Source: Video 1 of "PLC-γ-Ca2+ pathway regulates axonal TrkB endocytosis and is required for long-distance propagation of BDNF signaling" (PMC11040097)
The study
The authors grow embryonic rat and mouse cortical neurons in microfluidic chambers that separate cell bodies from axons, apply the growth factor BDNF to the axons, and test what the enzyme PLC-γ and calcium do in signalling from axon to cell body.

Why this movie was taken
It is the baseline recording of rat cortical axons in the axonal compartment, with vehicle and before any BDNF; companion movies show BDNF addition and the PLC-γ inhibitor U73122. Axons were loaded with Fluo-4 AM, a calcium indicator that is brighter when cytosolic calcium rises. Single panel, confocal; the colours appear to be an intensity scale (dark blue low, green higher), but no colour key is given. The printed clock runs from 0 to 25 s over 52 frames, about 0.5 s apart by that clock (the methods state 0.25 frames/s, which does not match). The scale bar is unlabelled; the related figure uses 10 µm. The direction of the cell bodies is not marked.

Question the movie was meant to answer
What does the axonal calcium signal look like over time without BDNF, and does it change anywhere in the field?

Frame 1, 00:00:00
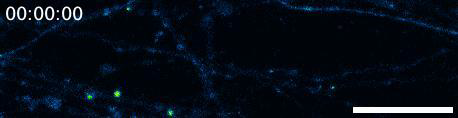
These are cortical axons that have grown away from their cell bodies into a separate compartment, so the frame holds only thin, crossing shafts and small swellings along them. A resting axon keeps cytosolic calcium near 100 nM, far below the millimolar level outside, because pumps and exchangers in the plasma membrane, the ER and mitochondria remove what leaks in. Calcium can rise through voltage-gated channels when an action potential passes, or from the ER when IP3 opens its receptors. BDNF is known to engage the second route: it activates TrkB, which recruits PLC-γ to make IP3. No BDNF is present here, so this recording tests how quiet or active the axons are on their own.

At the start the axons appear to be near rest, as Fluo-4 is dim along nearly every shaft. The somewhat brighter shafts and swellings may simply hold more dye-filled volume, since Fluo-4 brightness depends on thickness and loading as well as calcium. A few compact spots are far brighter than the axons around them. They could be varicosities with high calcium, dye trapped in organelles, or fragments of degenerating axon; one frame cannot separate these, but a transient should fade within seconds whereas trapped dye should persist.

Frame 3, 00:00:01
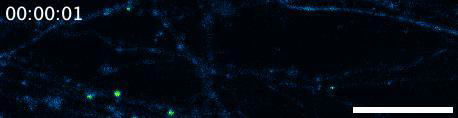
The axons stay at rest over this first second. Fluo-4 remains dim along the shafts, and the grainy brightening and fading of faint stretches and swellings is no larger than the flicker between neighbouring frames. No shaft brightens along its length, as it might if a burst of action potentials opened its voltage-gated calcium channels. A single spike could still be missed, because its calcium signal is small and brief compared with sampling every half second.

The three compact bright spots hold both their intensity and their position. This weighs slightly against brief, spike-driven transients, but a second is too short to rule out slow ER release or sustained high calcium in a varicosity. One faint spot beside the thin axons leaving the crossing does shift in the first half second, by about 0.5 µm if the scale bar is 10 µm. That is about 1 µm/s, a speed typical of fast axonal transport, so it may be a dye-filled organelle moving briefly and then stopping, although one step between two frames is thin evidence. The brighter spots, if they are organelles, are paused or anchored.

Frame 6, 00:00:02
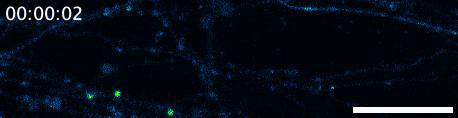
Most axons remain at rest, with calcium entry and removal apparently in balance. One exception lies just above the upper left axon, at the edge of the field, where Fluo-4 in a very faint stretch roughly doubles within half a second and stays raised to the end of this interval. A short calcium rise in a thin axon leaving the field would look like this, but only a few tens of dim pixels' worth of axon is in view, so I hold the reading loosely. Elsewhere no rise spreads along a shaft.

A short stretch of the brightest axon, near the upper edge, also looks slightly stronger by the end. That stretch was already brighter than its neighbours and the gain barely exceeds the flicker, so a thicker, dye-rich segment explains it as well as a small local calcium rise would.

The compact spots have now kept their place and most of their brightness for about two seconds. In hippocampal boutons, the signal from a single spike decays with a time constant near 0.3 s even with a slow indicator [PMC6477507], so isolated spikes become a less likely source. Trapped dye or sustained high calcium still fits.

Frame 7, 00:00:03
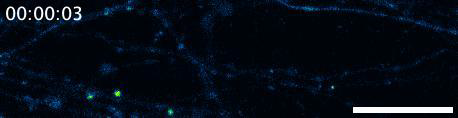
Most axons are still at rest, with no sign that calcium entry or release has outpaced removal. Fluo-4 stays low along the main shafts. The faint stretch above the upper left axon, at the edge of the field, is already fading from about twice its resting level. A quick rise followed by a slower fall is what removal after a small calcium entry would produce, although so short and dim a piece of axon could also be drifting through focus.

The short stretch of the brightest axon that I singled out earlier is losing its slight gain, while the adjoining shaft has not changed. This weakens the idea of a local calcium rise building there, and flicker over a dye-rich segment is now the simpler reading.

The compact spots persist in place with only small fluctuations. That adds a little support for trapped dye or sustained high calcium, without separating the two.

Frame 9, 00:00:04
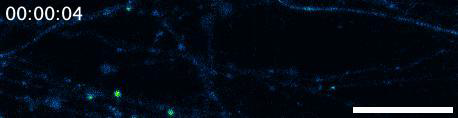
The axons are still holding calcium near its resting level: Fluo-4 stays low along the main shafts, and no rise spreads along any of them. All three compact spots brighten together for one frame, by roughly a tenth, and then fall back, as does a smaller spot on the upper left axon; the leftmost drops below its earlier level. A shared burst of firing could in principle raise calcium in several axons at once, but the shafts around these spots do not brighten with them, so a slight focus shift or noise is the simpler explanation.

The faint stretch above the upper left axon, at the edge of the field, is back at its resting level, about two seconds after it brightened. A swelling beside the smaller upper spot dims slightly, but the drop is close to the flicker. The short stretch of the brightest axon shows no trend. The brightest compact spot has stayed put for four seconds, which still fits trapped dye or sustained high calcium.

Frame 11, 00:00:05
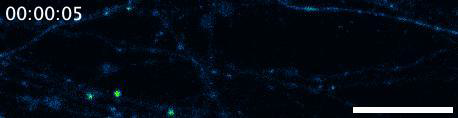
The axons remain near resting calcium: Fluo-4 stays low along the shafts, and no rise travels from one stretch to the next. The small changes are local and point in different directions. A small bright spot on the thin axons at right fades over about a second, while the leftmost compact spot and the short stretch of the brightest axon end slightly stronger. Neither a shared burst of firing nor a uniform focus change readily explains opposite shifts, so independent noise is the simplest reading. The fading spot could be a small varicosity clearing calcium, but its rise and fall would need to recur to be convincing.

The swelling on the upper left axon that dimmed earlier has brightened again, which weakens my suggestion that it was the tail of a calcium signal. The brightest compact spot has now persisted for five seconds, still consistent with trapped dye or sustained high calcium.

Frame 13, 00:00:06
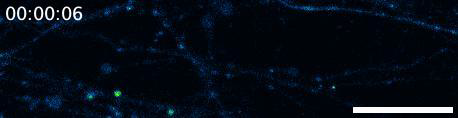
The axons still hold calcium near rest: Fluo-4 stays low along the shafts and no rise spreads along any of them. The upper left axon looks patchier by the end, but its swellings stay in place, so this is more likely weak signal and compression than calcium being cleared.

The short stretch of the brightest axon loses its slight gain again over about a second. Its repeated small rises and falls around one level suggest a dye-rich segment, though a weak local fluctuation in calcium remains possible.

A small spot on the thin axons at right, apparently the one that faded earlier, brightens to a sharp point. This is the recurrence I asked for, so a varicosity with small repeated calcium rises becomes somewhat more plausible. Such a tiny spot could also move in and out of focus, and the neighbouring shaft does not brighten with it. The larger compact spots persist, with the leftmost one dimmer.

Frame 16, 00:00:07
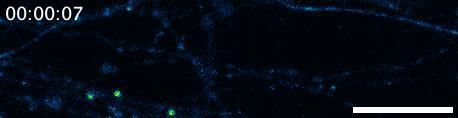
The axons keep calcium near its resting level for another second: Fluo-4 stays low along the shafts and no rise spreads from one stretch to the next. The rounded swelling below the upper left axon also holds its place and average brightness while its grain reshuffles.

The small spot on the thin axons at right now flips from a sharp point to a dimmer, broader patch, back to a point, and to a patch again, all within about a second. Fluo-4 could follow such rapid calcium changes, but a varicosity clearing calcium should dim without repeatedly changing its apparent size. I gave its recurrence too much weight earlier; noise, compression or slight focus changes now explain it better, though brief local release is not excluded.

The leftmost compact spot regains the brightness it had lost, and the other two persist in place. Their signal therefore fluctuates around a sustained level, which still fits trapped dye or lasting high calcium.

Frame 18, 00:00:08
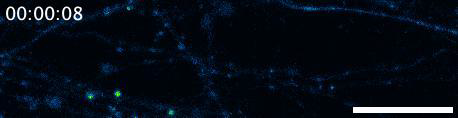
The axons still hold calcium near rest: Fluo-4 stays low along the shafts and no rise travels along any of them. The short stretch of the brightest axon brightens for about half a second and falls back, again around the same level, and the upper left shaft only looks fainter and grainier.

The compact spots differ in how much they change. The lowest dims in two steps over the second, by more than a quarter. The middle one dips by about a tenth at the end, which its saturated centre partly hides, while the leftmost hardly changes. Bleaching would not act so suddenly, but a slight focus shift could dim two spots more than a third if they lie at different depths. A varicosity pumping out a sustained calcium load could explain the lowest spot, but similar dips in these spots have reversed before. If the dimming continues, clearance gains support; if the spot recovers, fluctuation around a steady level remains the better reading.

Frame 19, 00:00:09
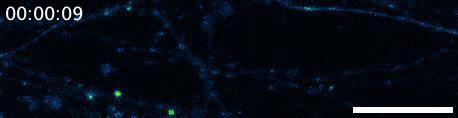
The axons still hold calcium near rest: Fluo-4 stays low along the shafts and no rise spreads along any of them. The lowest compact spot, which I was following as a possible case of calcium clearance, has regained its brightness, and the middle one has regained its smaller loss, so fluctuation around a steady level is now the better reading. Fresh calcium entry could also refill a varicosity, but the axon beside the lowest spot shows no rise. The leftmost spot dims over the same half second, so the three do not share one cause such as a burst of firing in their axons.

The short stretch of the brightest axon brightens again, to a small point that stands out from its shaft. A weak local calcium rise there is possible, but the signal does not extend along the axon and earlier gains at this site reversed within about a second, so it needs to persist or grow to count as an event.

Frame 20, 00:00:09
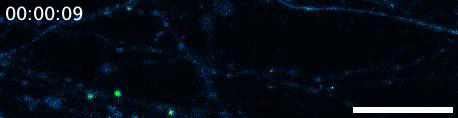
The axons still hold calcium near rest: Fluo-4 stays low along the shafts, and no rise spreads along any of them in this half second. The small point on the brightest axon, which had to persist or grow to count as a calcium event, has instead fallen back toward the level of its shaft. Local release that was cleared quickly is not excluded, but another reversal around the same level favours flicker over a dye-rich segment.

Near the left edge, a small swelling loses its bright centre while the faint patches around it only rearrange their grain. Calcium clearance from a single varicosity could look like this, but so could noise in a dim, compressed signal. The three larger compact spots persist in place, which still fits trapped dye or sustained high calcium.

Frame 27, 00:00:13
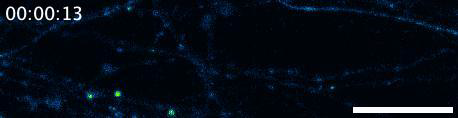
Nearly all the axons still hold calcium near rest over this longer stretch of nearly four seconds, and no rise spreads along a shaft. One site changes slowly. The large, soft-edged swelling on the broad, faint axon that runs through the central crossing, at its upper end, gains about a fifth in Fluo-4, while its shaft and the similar swelling beside it stay level. Slow local calcium entry or ER release would fit, but a thick swelling away from the focal plane could also be shifting in depth.

The short stretch of the brightest axon still shows no lasting rise. A beaded swelling on the central crossing axon is fainter by the end, a recent drop.

The three compact spots remain in place, so anchored varicosities, paused organelles or stationary debris fit better than moving cargo. The small spot on the thin axons at right is less fixed: it sits about 0.2 µm nearer the crossing early in this interval, if the bar is 10 µm, then moves back, as a tethered organelle might.

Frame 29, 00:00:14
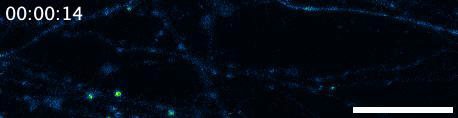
The axons still keep calcium near rest along their shafts, and no rise spreads along any of them. The large swelling at the upper end of the broad axon through the crossing is at its brightest so far, about a third above its resting level, without its shaft following. This is now more than flicker, so slow local calcium entry or release is possible, as is a change in depth. The beaded swelling on the central crossing axon, which had faded by the last note, is brighter again, so its dip was probably fluctuation rather than lasting calcium clearance.

The short stretch of the brightest axon strengthens and stays stronger for about half a second, while the adjoining shaft shows no matching rise. Earlier gains here reversed, so a dye-rich segment remains the simpler reading unless this one lasts.

The lowest compact spot turns paler and more diffuse while the small spot on the thin axons at right holds. The other two compact spots stay in place, still fitting trapped dye or sustained high calcium.

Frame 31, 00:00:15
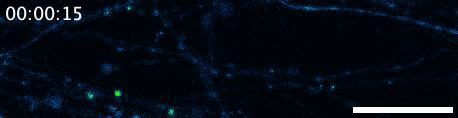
The axons still hold calcium near rest along their shafts, and the one swelling that had been gaining now loses its gain. Fluo-4 in the large swelling at the upper end of the broad axon through the crossing falls back to its resting level within about a second. Calcium being cleared after a slow local rise would do this, but so would a thick swelling slipping out of focus, and its shaft never joined in.

The stronger signal on the short stretch of the brightest axon, which had to last to count, has slipped back toward its shaft within about half a second. Another reversal favours flicker over a dye-rich segment.

The beaded swelling on the central crossing axon brightens slightly, then turns fainter and more diffuse. It has now dipped, recovered and dipped again without the adjoining shaft following, which fits fluctuation better than a varicosity clearing calcium. The leftmost compact spot only spreads, with about the same total signal, while the middle and lowest recover a little. Their fixed positions still fit trapped dye or sustained high calcium.

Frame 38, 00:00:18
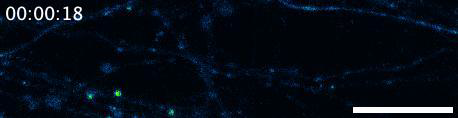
At the end of this interval calcium begins to rise in two axons that had been near rest. A thin, faint axon above the brightest one, at its far end, nearly doubles its Fluo-4 signal in the last half second along the whole length in view. In the same frame the large swelling at the upper end of the broad axon through the crossing gains about a fifth. A rise appearing along a whole axon at once, and in two axons together, suggests action potentials opening voltage-gated channels, perhaps in a shared burst. One frame is not enough to be sure, so the signal must persist or grow.

Until then the axons were quiet. The leftmost compact spot is palest near 16 s, strengthens by 17 s and slips again. The lowest peaks later and then pales, and the middle one ends slightly dimmer. None of these changes is shared, and their fixed positions still fit trapped dye or sustained high calcium. The rounded swelling below the upper left axon has crept up slightly, without a sudden step.

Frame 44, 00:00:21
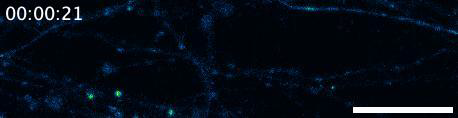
Calcium rises clearly in two axons here, without any BDNF. In the thin, faint axon above the brightest one, Fluo-4 reaches about three times its resting level by 19 s along the whole visible length, then starts to fall. An increase within a second along the entire segment, followed by slower decline, is the pattern expected from a burst of action potentials with entry through voltage-gated channels, though the dye does not show the source. The axons are still joined to their cell bodies in the other compartment, so spikes can reach them.

The broad axon through the crossing rises with it but more slowly. Its large upper swelling gains about two thirds by 21 s, its lower shaft about a third, and a swelling at its lower end brightens too. A similar soft-edged swelling beside the upper one stays level, so a focus change is an unlikely cause. The common onset suggests shared firing or two branches of one neuron.

The brightest axon and the beaded axons do not join in. The three compact spots stay in place and only fluctuate, so they do not report this event.

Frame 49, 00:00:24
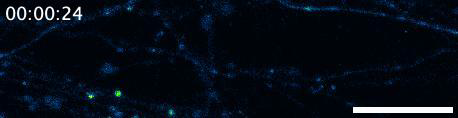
The two active axons now clear their calcium. Fluo-4 in the thin, faint axon above the brightest one falls smoothly and is back near rest by 24 s, about six seconds after it rose; the decline has a time constant near three seconds. A single spike clears far faster in hippocampal boutons [PMC6477507], so a train of spikes or a slow ER contribution is more likely. The broad axon through the crossing peaks a little later, near 22 s, and its upper swelling has lost nearly half its gain by the end. The slower course could reflect a larger volume or a longer burst.

The other axons stay near rest, and the short stretch of the brightest axon only flickers. The middle and lowest compact spots now sit below their starting levels, while the rounded swelling below the upper left axon has crept up by about a fifth. Such opposite, gradual trends fit a slow focus drift better than calcium or bleaching alone.

A BDNF response would therefore have to differ from a brief spontaneous transient in size, duration or the axons involved.

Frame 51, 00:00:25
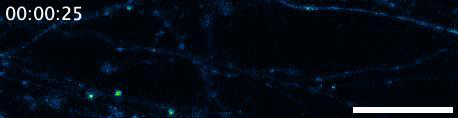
The two active axons have returned to rest. The thin, faint axon above the brightest one is at its earlier level, and the upper swelling of the broad axon through the crossing drops back within about half a second. Only the swelling at its lower end stays somewhat raised. Calcium removal has therefore caught up, and the earlier signal was a transient and not a lasting shift.

The thin axon leading through the central crossing shows a more continuous trace, about 15% above its level at the start and seen along most of its length. A small, slow calcium rise could do this, but out-of-focus swellings nearby have brightened as gradually while other structures dimmed, so focus drift explains it about as well.

The compact spots persist in place, unresolved between trapped dye and sustained high calcium. Isolated spikes could still fall between samples, and steady calcium cannot be measured from uncalibrated Fluo-4. Axons that produced the transient are clearly able to report a calcium rise; for the others this recording cannot say.

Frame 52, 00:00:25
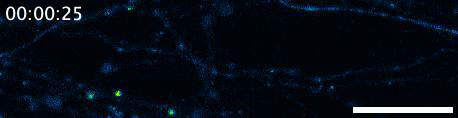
The axons show no new calcium event in this final half second. The thin, faint axon that had the transient and the upper swelling of the broad axon through the crossing both stay at rest, so their calcium has remained cleared. The thin axon through the central crossing keeps its slightly stronger trace without a further step; one swelling there gains a sharper centre, but noise in a dim, compressed signal would look the same.

The small point on the brightest axon falls back toward its shaft again, and the small spot on the thin axons at right fades. The leftmost compact spot turns more diffuse while the middle one stays bright, so these sites still vary independently. The baseline is therefore mostly quiet, with one resolved spontaneous transient shared by two axons and much smaller flicker elsewhere.

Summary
Axons keep resting cytosolic calcium low because pumps, exchangers, ER and mitochondria remove what leaks in. Spikes can raise it through voltage-gated channels; BDNF is known to do so through TrkB, PLC-γ and IP3-driven ER release. In this vehicle recording most axons stay near rest from 0 to 25 s, but not all. At about 18 s a thin, faint axon above the brightest one brightens along its whole visible length, reaches about three times its resting Fluo-4 signal by 19 s, and returns to rest by 24 s. The broad axon through the central crossing rises from the same moment: its upper swelling gains about two thirds, peaks at 21–22 s and is back at rest by about 24.5 s. The fast onset along a whole axon, slower decay and common start suggest a spontaneous burst of spikes, though the source of the calcium is not shown. A very faint stretch at the edge of the field may also have a small transient at 2–4 s, and the same upper swelling gains slightly from 10 to 14 s. Three compact spots persist in place, fluctuate independently and do not join the event. Slow drifts in opposite directions, such as a 15% loss in the middle spot and a 20% gain in the rounded swelling, fit a small focus change.

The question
Without BDNF, the axonal signal is low and roughly steady in most of the field, but two axons change clearly: a single shared calcium transient that begins at 18 s and lasts about six seconds. The movie answers the question clearly for rises of this size. Weaker local release could hide in the noise, and isolated spikes could fall between samples. If the methods' 0.25 frames/s is the true rate, the transient would last nearly a minute, which would favour slow release over a spike burst. Uncalibrated Fluo-4 gives no absolute level. The companion BDNF recording shows the same field. There a different thin axon, through the central crossing and dim here, brightens several-fold from about 7 s and stays high to the end, while the faint axon active here fires another brief transient of its own. Brief transients are therefore part of the baseline; a sustained rise is what sets the BDNF recording apart, although one field cannot prove that BDNF caused it.

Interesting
First, two axons become active together in the vehicle. Shared network firing, or two branches of one neuron, is the likely cause; I am confident in the rise and its timing, less in the mechanism. Tetrodotoxin or calcium-channel block, with IP3-receptor block in parallel, would separate spikes from ER release.

Second, the thin axon that later responds in the BDNF recording is already about 15% brighter by the end of this one, along most of its length. Focus drift could explain this, since nearby out-of-focus swellings also brighten; my confidence in a real calcium rise is low. A calcium-insensitive dye imaged in parallel would test it.

Third, the three compact spots stay far brighter than nearby shafts, hold their places and ignore the transient. They could be dye trapped in organelles, varicosities with sustained high calcium, or axon fragments. Organelle markers, and calcium chelation followed by ionophore, would separate these. Smaller spots are less fixed: one shifts about 0.5 µm in the first half second and another moves about 0.2 µm and back near 10 s, if the bar is 10 µm. Longer, faster imaging on a confirmed time and length scale would show whether they are transported cargo.

